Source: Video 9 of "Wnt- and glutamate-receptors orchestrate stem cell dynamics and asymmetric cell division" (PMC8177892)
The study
The authors give single mouse embryonic stem cells (ESCs) a localised Wnt3a signal, Wnt3a protein bound to 2.8 µm microbeads, and film contact and division. They ask what Wnt-pathway components and AMPA/Kainate-type glutamate receptors do in this, using knockouts and inhibitors.

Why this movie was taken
It illustrates how spindle angle was measured. Wild-type (W4) ESCs are filmed in brightfield with no fluorescent marker; Wnt3a-beads are small black spheres. A title card comes first, then example dividing cells, with annotated stills labelled 'Anaphase'. In stills, white lines mark the cell's minor and major axes; a yellow line points to the bead, and the printed value is its angle from the minor axis, measured at anaphase. By this convention 90° is a fully bead-oriented division. The methods state one image per minute (10x objective); no clock is visible in the frames supplied. Scale bar 20 µm. Other beads may lie free nearby.

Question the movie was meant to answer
When a cell touching a Wnt3a-bead divides, how is its division axis placed relative to the bead at anaphase?

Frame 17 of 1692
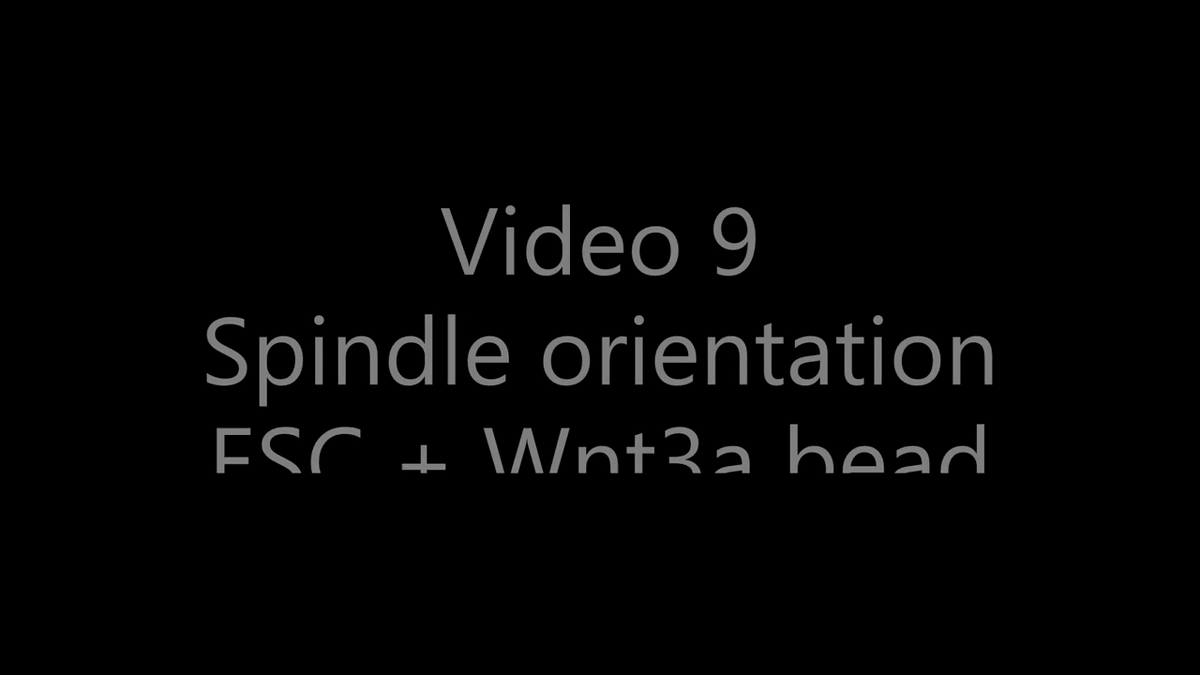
The system is a single mouse embryonic stem cell touching a bead that carries Wnt3a, so Wnt reaches only one patch of its membrane. In other work, Wnt3a binds Frizzled and the co-receptors LRP5/6, recruits Dishevelled and stabilises β-catenin. A soluble ligand would engage these receptors all around the cell, whereas the bead gives the signal a direction.

When such a cell enters mitosis it normally rounds up and builds a bipolar spindle. Astral microtubules reach the cortex, where, in many animal cells, dynein anchored by LGN and NuMA pulls on them and turns the spindle. At anaphase the chromatids separate along the spindle axis, and the cleavage furrow then forms across it. The elongating cell's long axis therefore stands in for the spindle, which brightfield does not show directly here. A bead-facing division would place one daughter next to the Wnt source and the other away from it; an unguided spindle should take varied angles to the bead. Local Wnt receptor signalling could probably bias the cortical pulling, but this movie has no marker to test that.

No cell is in view yet: the title card announces only spindle orientation in ESCs with a Wnt3a-bead, so the cell's mitotic stage and bead contact remain unknown.

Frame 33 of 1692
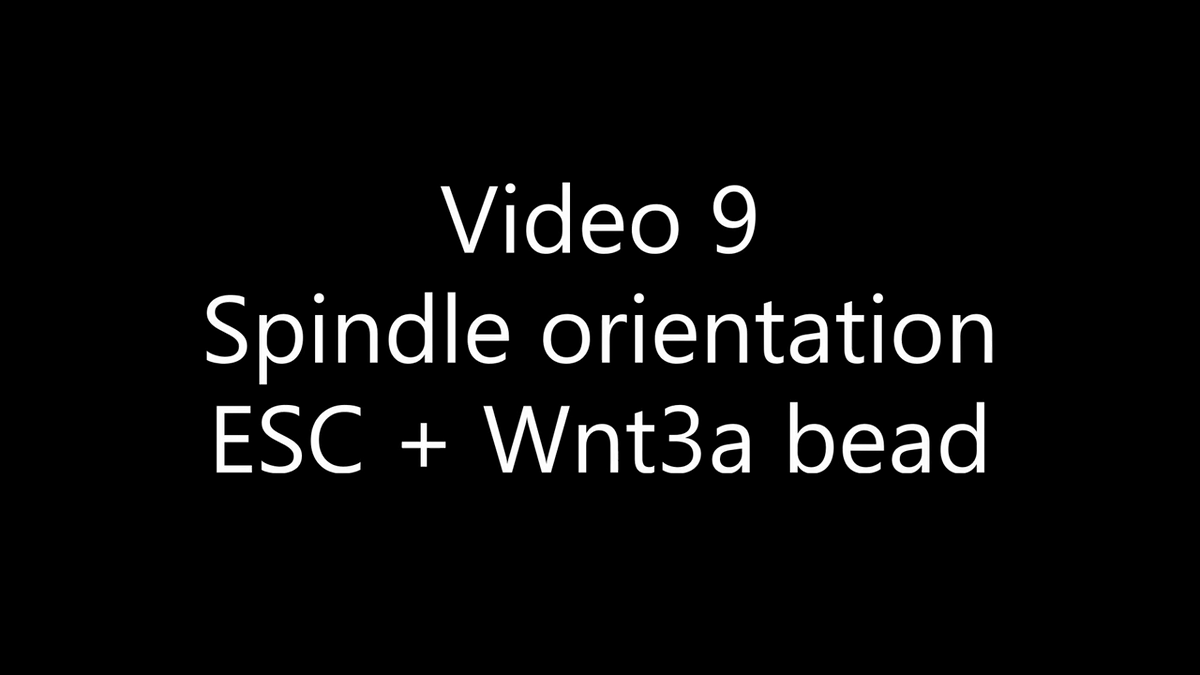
No embryonic stem cell is in view yet; only the title card has finished appearing, so this interval says nothing about bead contact, mitotic stage or division axis.

When a cell does appear, the timing of the measurement will matter. In many cultured mammalian cells the spindle rotates and rocks during prometaphase and metaphase, while cortical motors pull on its astral microtubules, and it largely settles by anaphase. A bead's position relative to a round metaphase cell would therefore be a poor guide to the final axis, whereas anaphase elongation shows the axis along which the chromatids are actually separating. With one image per minute, as the methods state, anaphase would probably span only a few images. The bead can also shift on the membrane, so a good alignment could come from the spindle turning toward the bead or from the bead moving toward a pole; the images before anaphase should help separate these.

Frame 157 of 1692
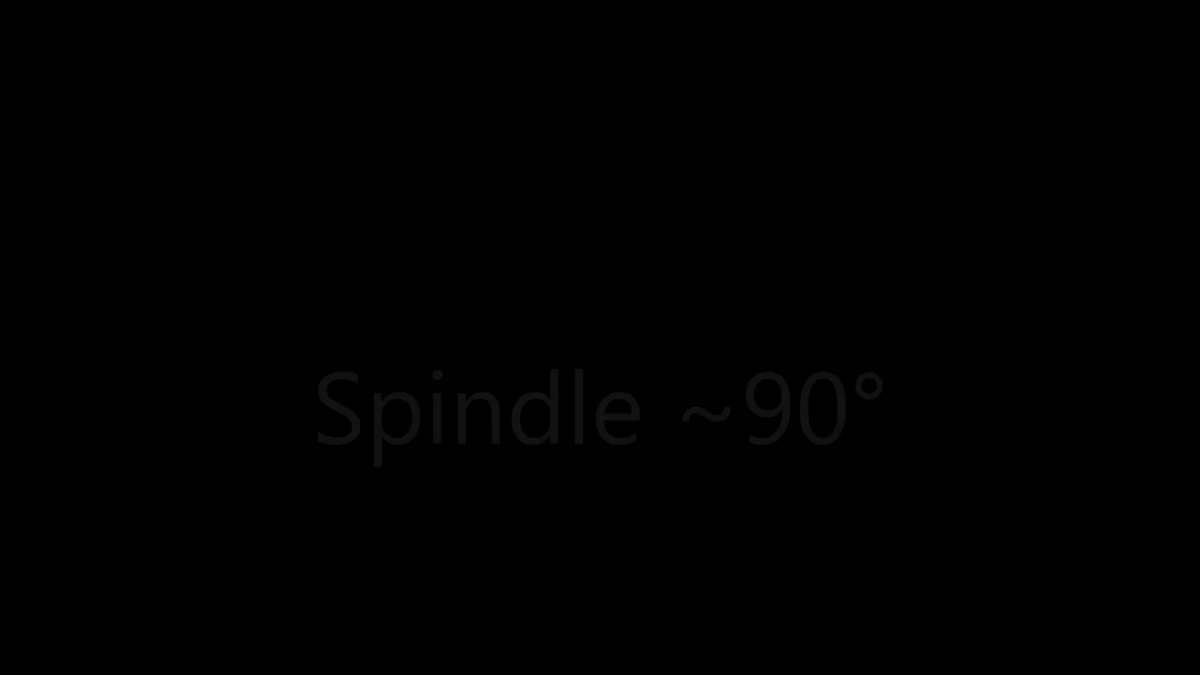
No embryonic stem cell is in view yet, but a new card announces that the next example will divide with its spindle at about 90°. By the movie's convention, that means the bead lies along the cell's long axis, with one spindle pole facing the Wnt3a contact and the cleavage plane falling across the line to the bead. The daughter nearest the bead should then keep the Wnt source while its sister forms away from it. In earlier work on ESCs with Wnt3a-beads, such divisions gave a bead-side daughter with higher pluripotency markers and a far daughter that began to differentiate, so the angle could matter for fate.

The card gives the outcome in advance, so this example can show what an aligned division looks like but not how often ESCs achieve it. The angle is also measured in the image plane, so a spindle tilted toward or away from the dish would be only partly captured.

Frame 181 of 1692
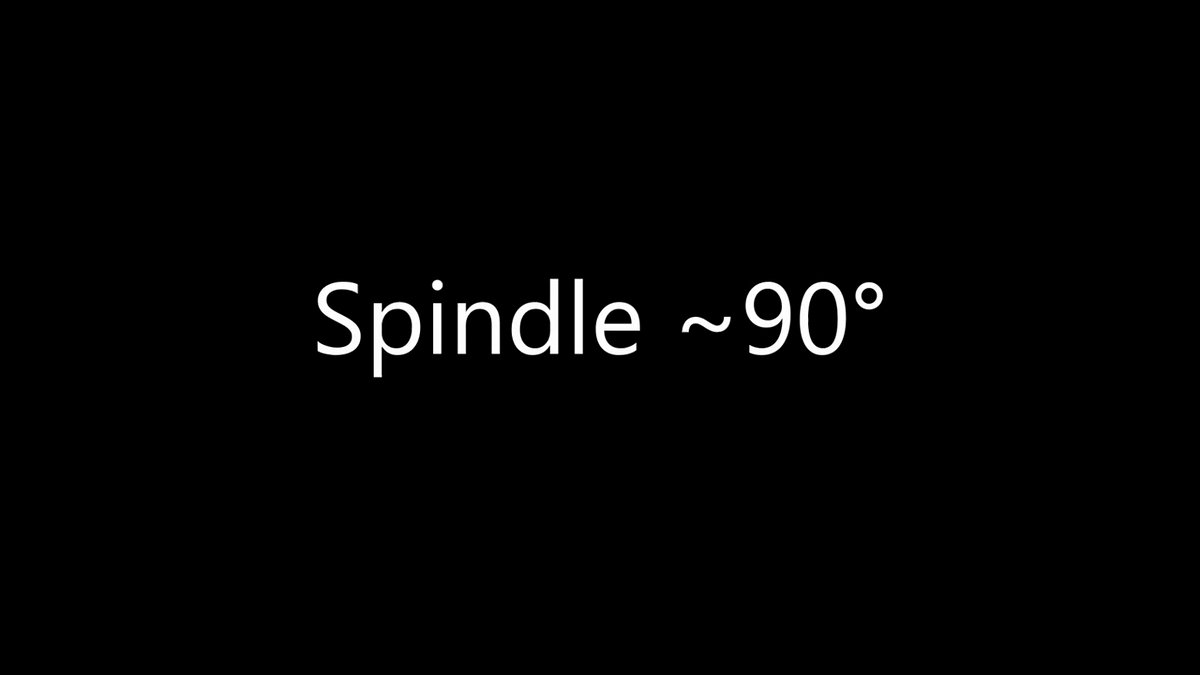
No embryonic stem cell is in view yet; the card announcing a spindle at about 90° has only become fully legible, so bead contact and mitotic progress remain unseen.

When the cell appears, its shape and attachments before mitosis will be worth checking, because Wnt3a is not the only cue that could place a spindle. In other cultured cells, the spindle tends to follow the interphase long axis, and retraction fibres left on the substrate during rounding pass the earlier adhesion pattern to the cortical motors. If this ESC was already stretched toward the bead, adhesion geometry alone could give a 90° division. If it rounded up without such a bias, a bead-facing axis would fit local Wnt guidance better, although an unguided spindle will sometimes line up by chance, so a single cell cannot settle the cause.

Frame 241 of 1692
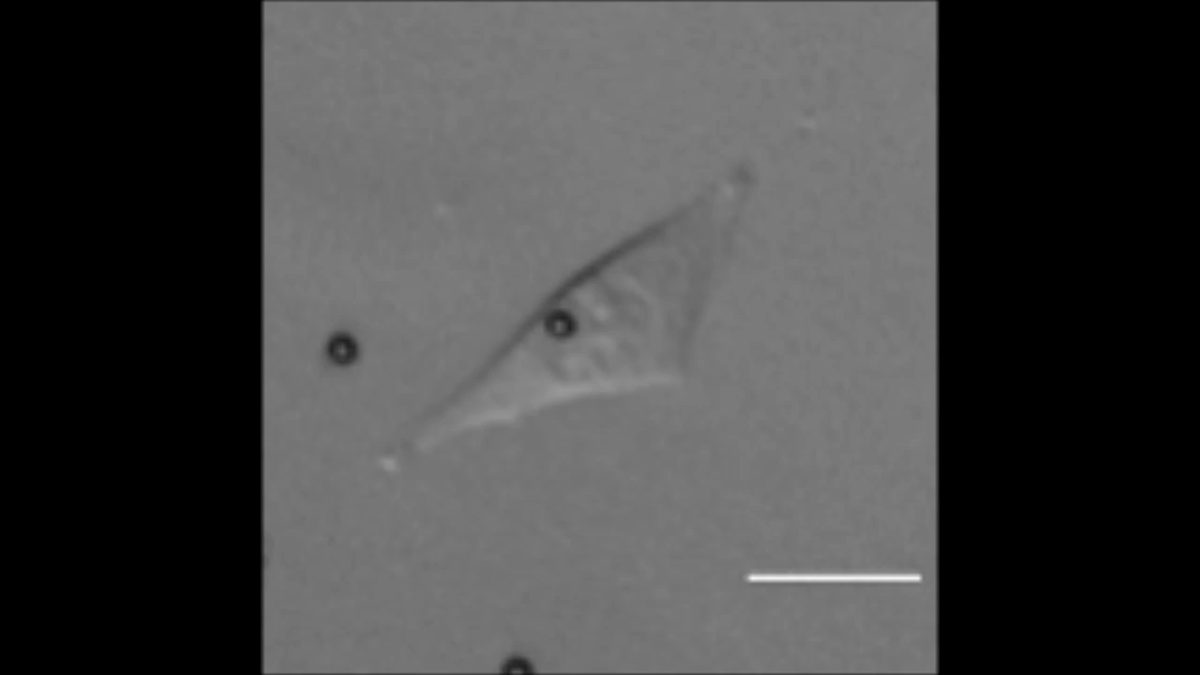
The embryonic stem cell is in interphase: it is still spread and pulled between three pointed corners, spanning roughly 50 µm from tip to tip. The inwardly curved edges between the corners suggest actomyosin tension between adhesion sites. The textured oval in the cell body is probably the nucleus, with nucleoli still visible, so mitotic rounding has not begun.

One Wnt3a-bead overlies the cell body beside this nucleus, near one long flank, while the other two lie clear of the cell. Wnt could therefore be signalling from a patch close to the nucleus, although brightfield cannot show whether the bead sits on, under or inside the cell, or whether its receptors are active.

The bead is off to the side rather than at either tip, so a spindle simply following this long axis would not obviously point at it. Adhesion geometry alone thus looks a weaker explanation for a 90° division, unless the cell or bead shifts before rounding.

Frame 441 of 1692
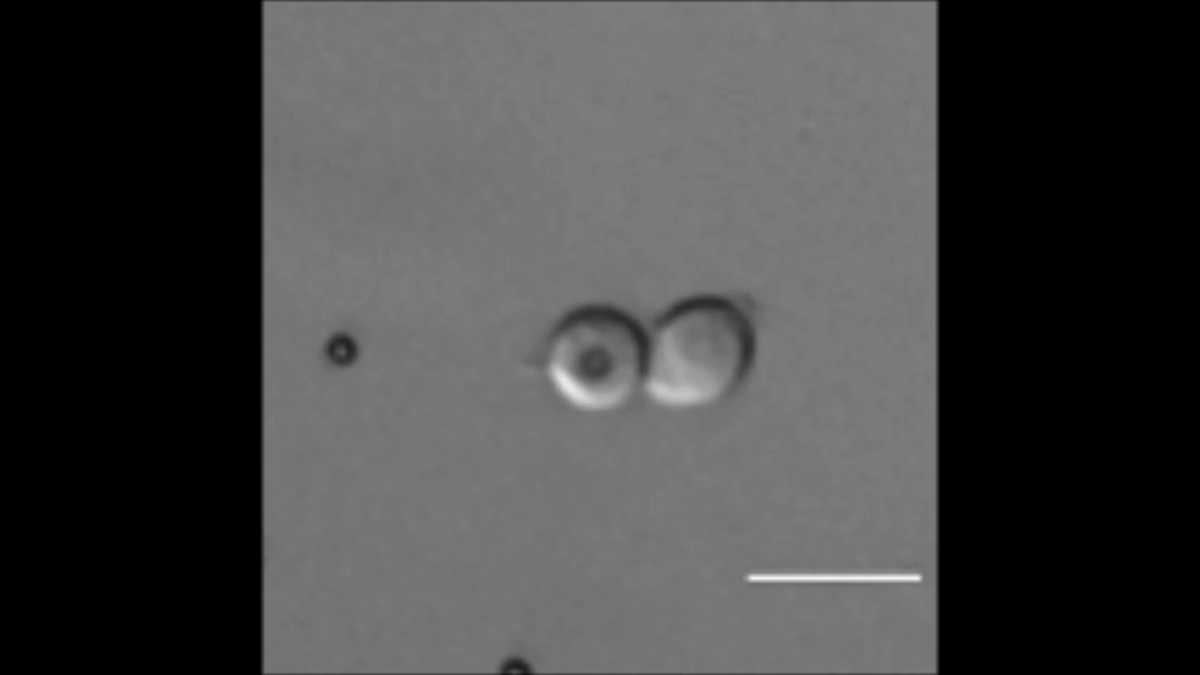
The stem cell goes through mitosis in this interval, and the bead ends up with one daughter. While the cell was still spread, the bead moved about 6 µm, from the nucleus's flank to its tail-facing side. The cell then retracted its corners and rounded up over about eight images, roughly 8 minutes, leaving a thin retraction fibre from the old tail as adhesions released and cortical actomyosin probably tightened. The bead then swung about 40° around the periphery, either by cortical movement or by whole-cell rotation.

A straight band next crosses the round cell for several images, probably the metaphase plate seen edge-on. It lies roughly 45° from the direction of the bead, so a spindle across it would face the bead only partly. The band then blurs, perhaps because the spindle rocks or tilts, so its last turn cannot be followed.

After about 13 minutes round, the cell elongates within a single image, with the bead in one polar half about 20° off the axis. This axis lies 55–60° from the interphase long axis, so the spindle did not simply follow the old shape. Local Wnt guidance fits, but the bead's own movement also contributed. The furrow then separates two similar-sized daughters, and the pair swings about 25°, showing why the angle is measured earlier.

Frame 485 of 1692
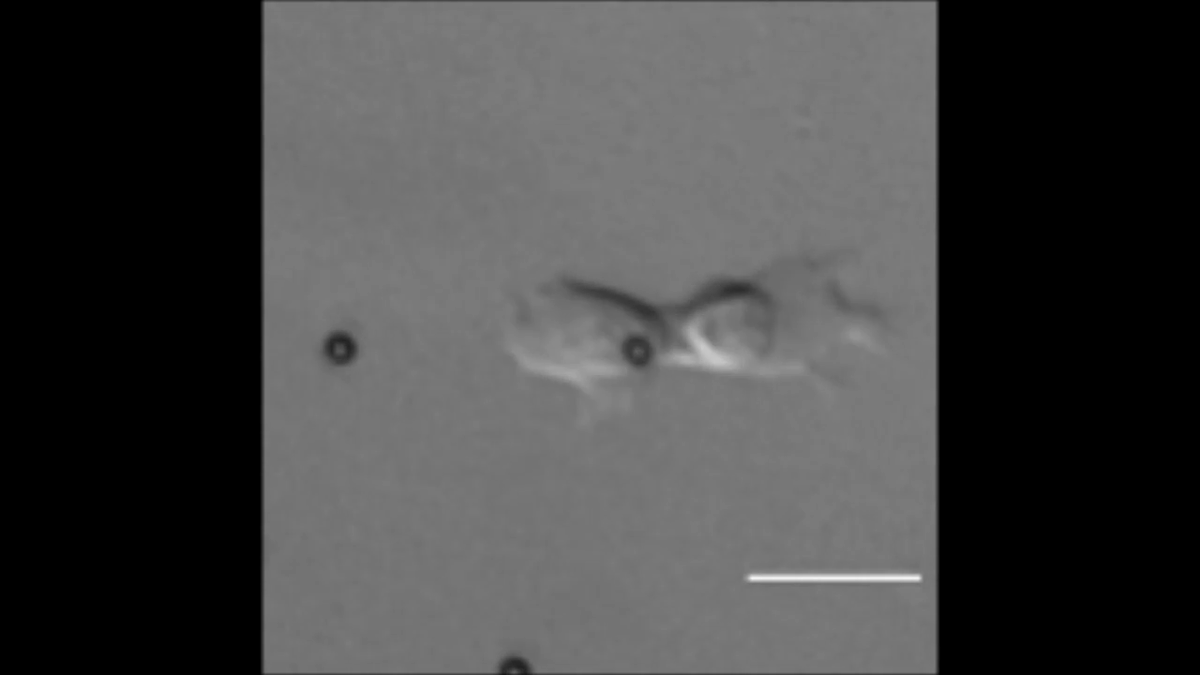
The two daughters are leaving mitosis and spreading back onto the dish, mostly away from each other. Small protrusions form first on the bead-side daughter's flank and the sister's outer end. Both cells then flatten quickly, and the pair roughly doubles in length to about 45 µm. As Cdk1 activity falls, cortical tension normally relaxes, integrin adhesions rebuild and Rac-driven actin pushes out lamellipodia; the sister's broad outer fan fits this. A narrow link still joins the cells, perhaps the midbody bridge or simple contact, so abscission cannot be judged.

The bead stays with the same daughter but moves about 5 µm, from over its centre to its sister-facing edge. Rearward actin flow probably carried it there, or the cell advanced beneath it. Its sharper focus suggests it rode on top of the round cell and sank as the cell flattened. Wnt contact therefore moves around the daughter after division, so this new position says nothing about the anaphase spindle angle.

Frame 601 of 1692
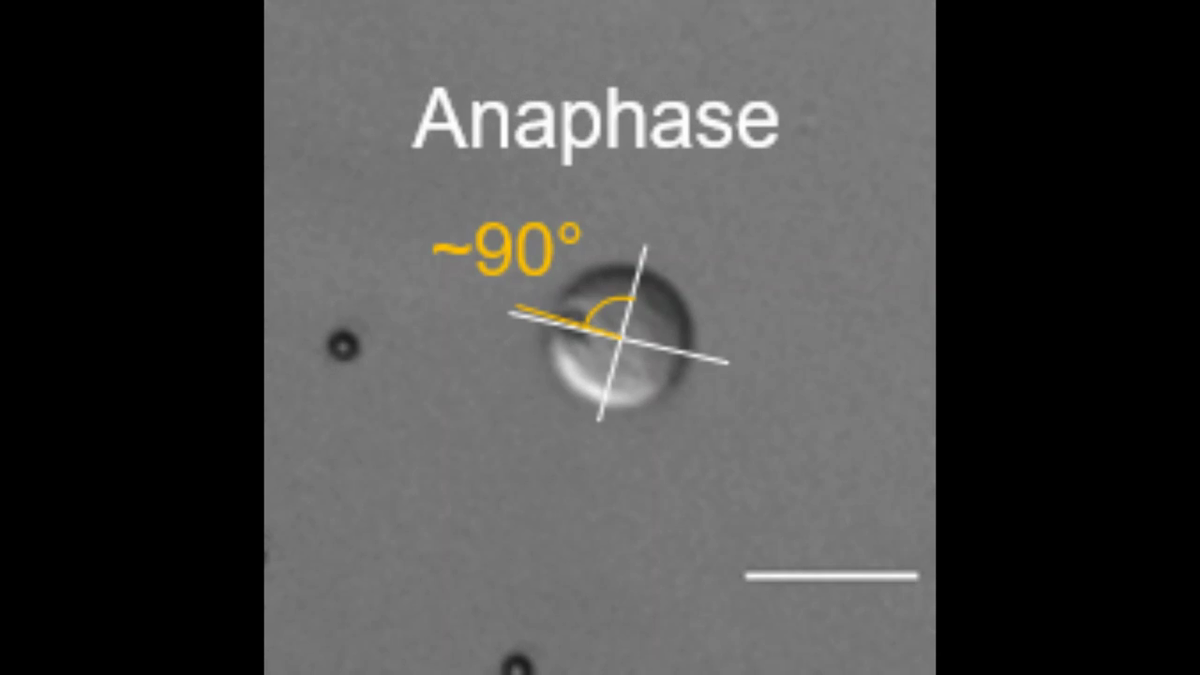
The movie returns to the same stem cell before it split, held still at the point the authors score as anaphase, so no new cell behaviour unfolds here. This still is the last round image seen before the cell elongated, about a minute earlier. The Wnt3a-bead lies within about 10° of the drawn major axis, giving the printed ~90°: one spindle pole should face the bead, and the furrow should form across that line, consistent with one daughter keeping the bead.

The cell is still almost circular, about 16–17 µm across, so this is probably anaphase onset, when chromatids are parting but polar cortical relaxation and spindle elongation have barely stretched the cell. The outline alone cannot verify the major axis without labelled chromosomes, but the elongation a minute later ran within about 10° of it, which supports the scored axis. The bead was then about 20° off the elongation axis, so the alignment was good rather than exact.

The bead also lies inside the outline, about three-quarters of the way to the edge; if on the surface, it would sit roughly 40° out of plane, so ~90° describes alignment in projection only.

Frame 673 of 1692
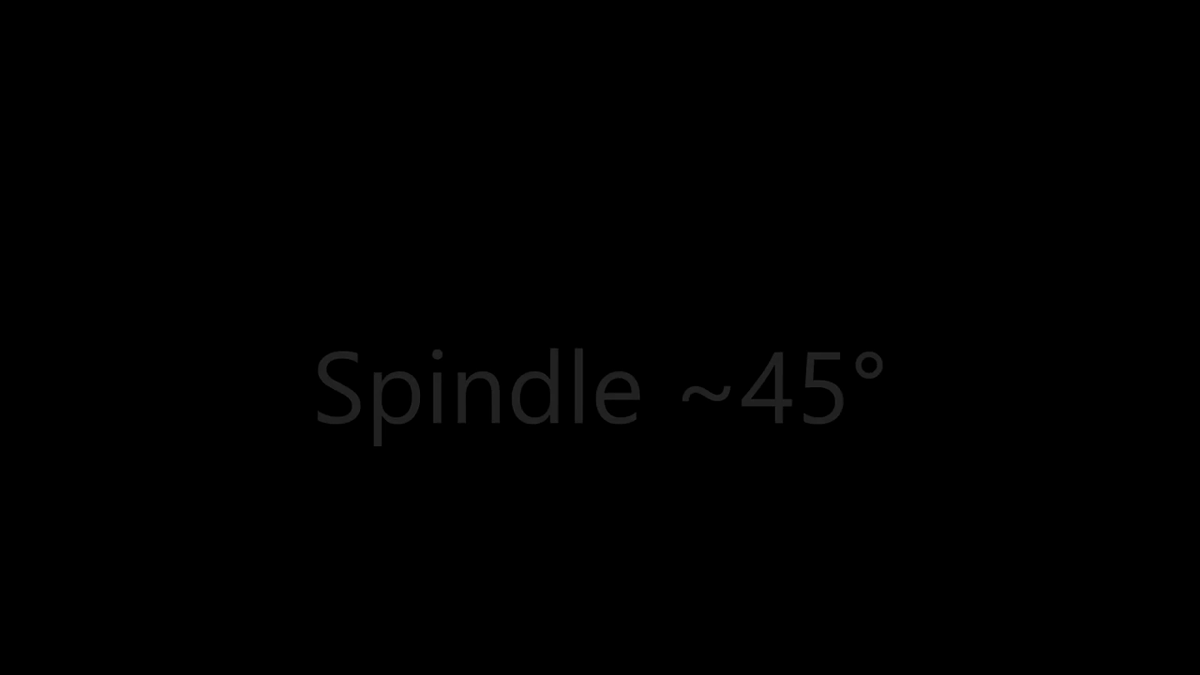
No dividing stem cell is in view now: the aligned example stayed frozen at its scored anaphase, and a new card announces a division at about 45°. By the movie's convention, the Wnt3a-bead will lie midway between a spindle pole and the cleavage plane. The furrow would probably still leave it with one daughter, but nearer the new boundary between sisters, so Wnt inheritance can be one-sided even when the spindle does not point at the source.

A 45° axis could arise several ways. Cortical pulling toward the bead might be too weak, or begin too late, to finish turning the spindle before anaphase; adhesion cues might compete with it; the bead might slide after the axis was set; or the spindle might be unguided. In the image plane, random axes would average 45°, so this value alone cannot separate partial guidance from none. Bead movement between rounding and anaphase will be the useful evidence.

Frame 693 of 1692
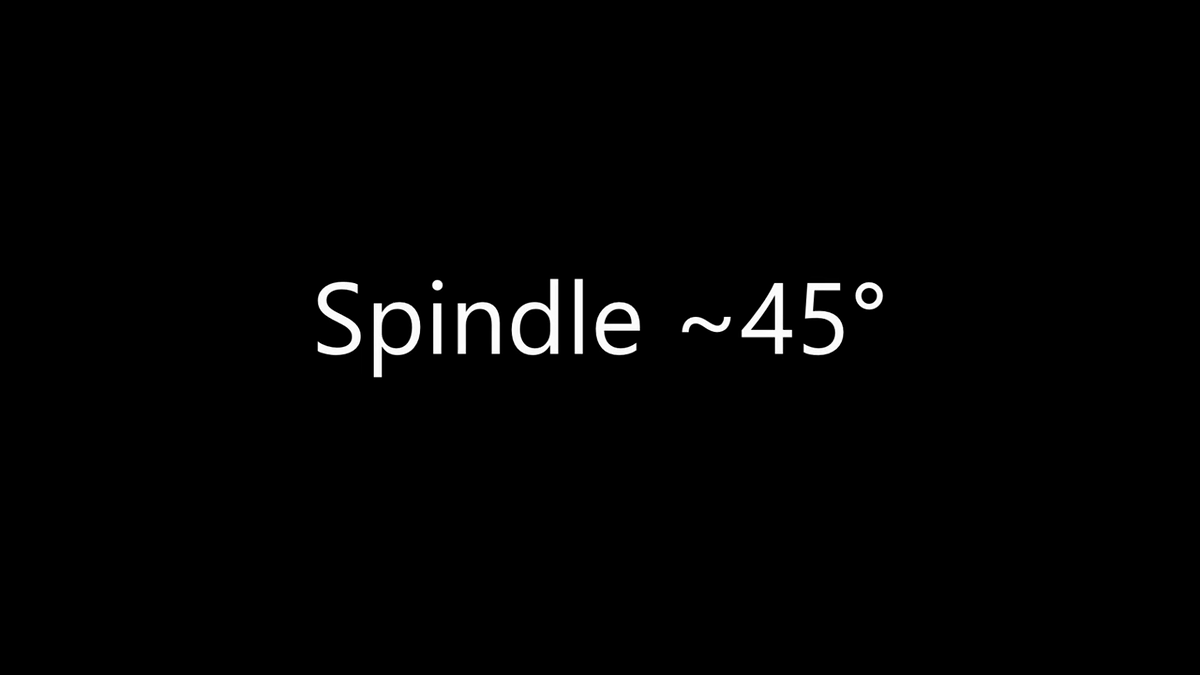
No embryonic stem cell is in view yet; the card announcing a division at about 45° has only become fully legible, so bead contact, rounding and the spindle's path to that angle remain unseen.

One known link makes partial alignment plausible. In fly sensory precursors and zebrafish gastrulae, Frizzled and Dishevelled help orient the spindle through NuMA (Mud in flies), which recruits dynein to the cortex. If the Wnt3a-bead uses a similar route in ESCs, which this movie cannot test, the bead would bias pulling on nearby astral microtubules rather than lock a pole in place. Pulling elsewhere on the cortex could then leave the spindle oblique. An axis that approaches the bead and stops short would fit such competition; one that never turns would suggest weak or absent guidance, provided the bead itself stays put.

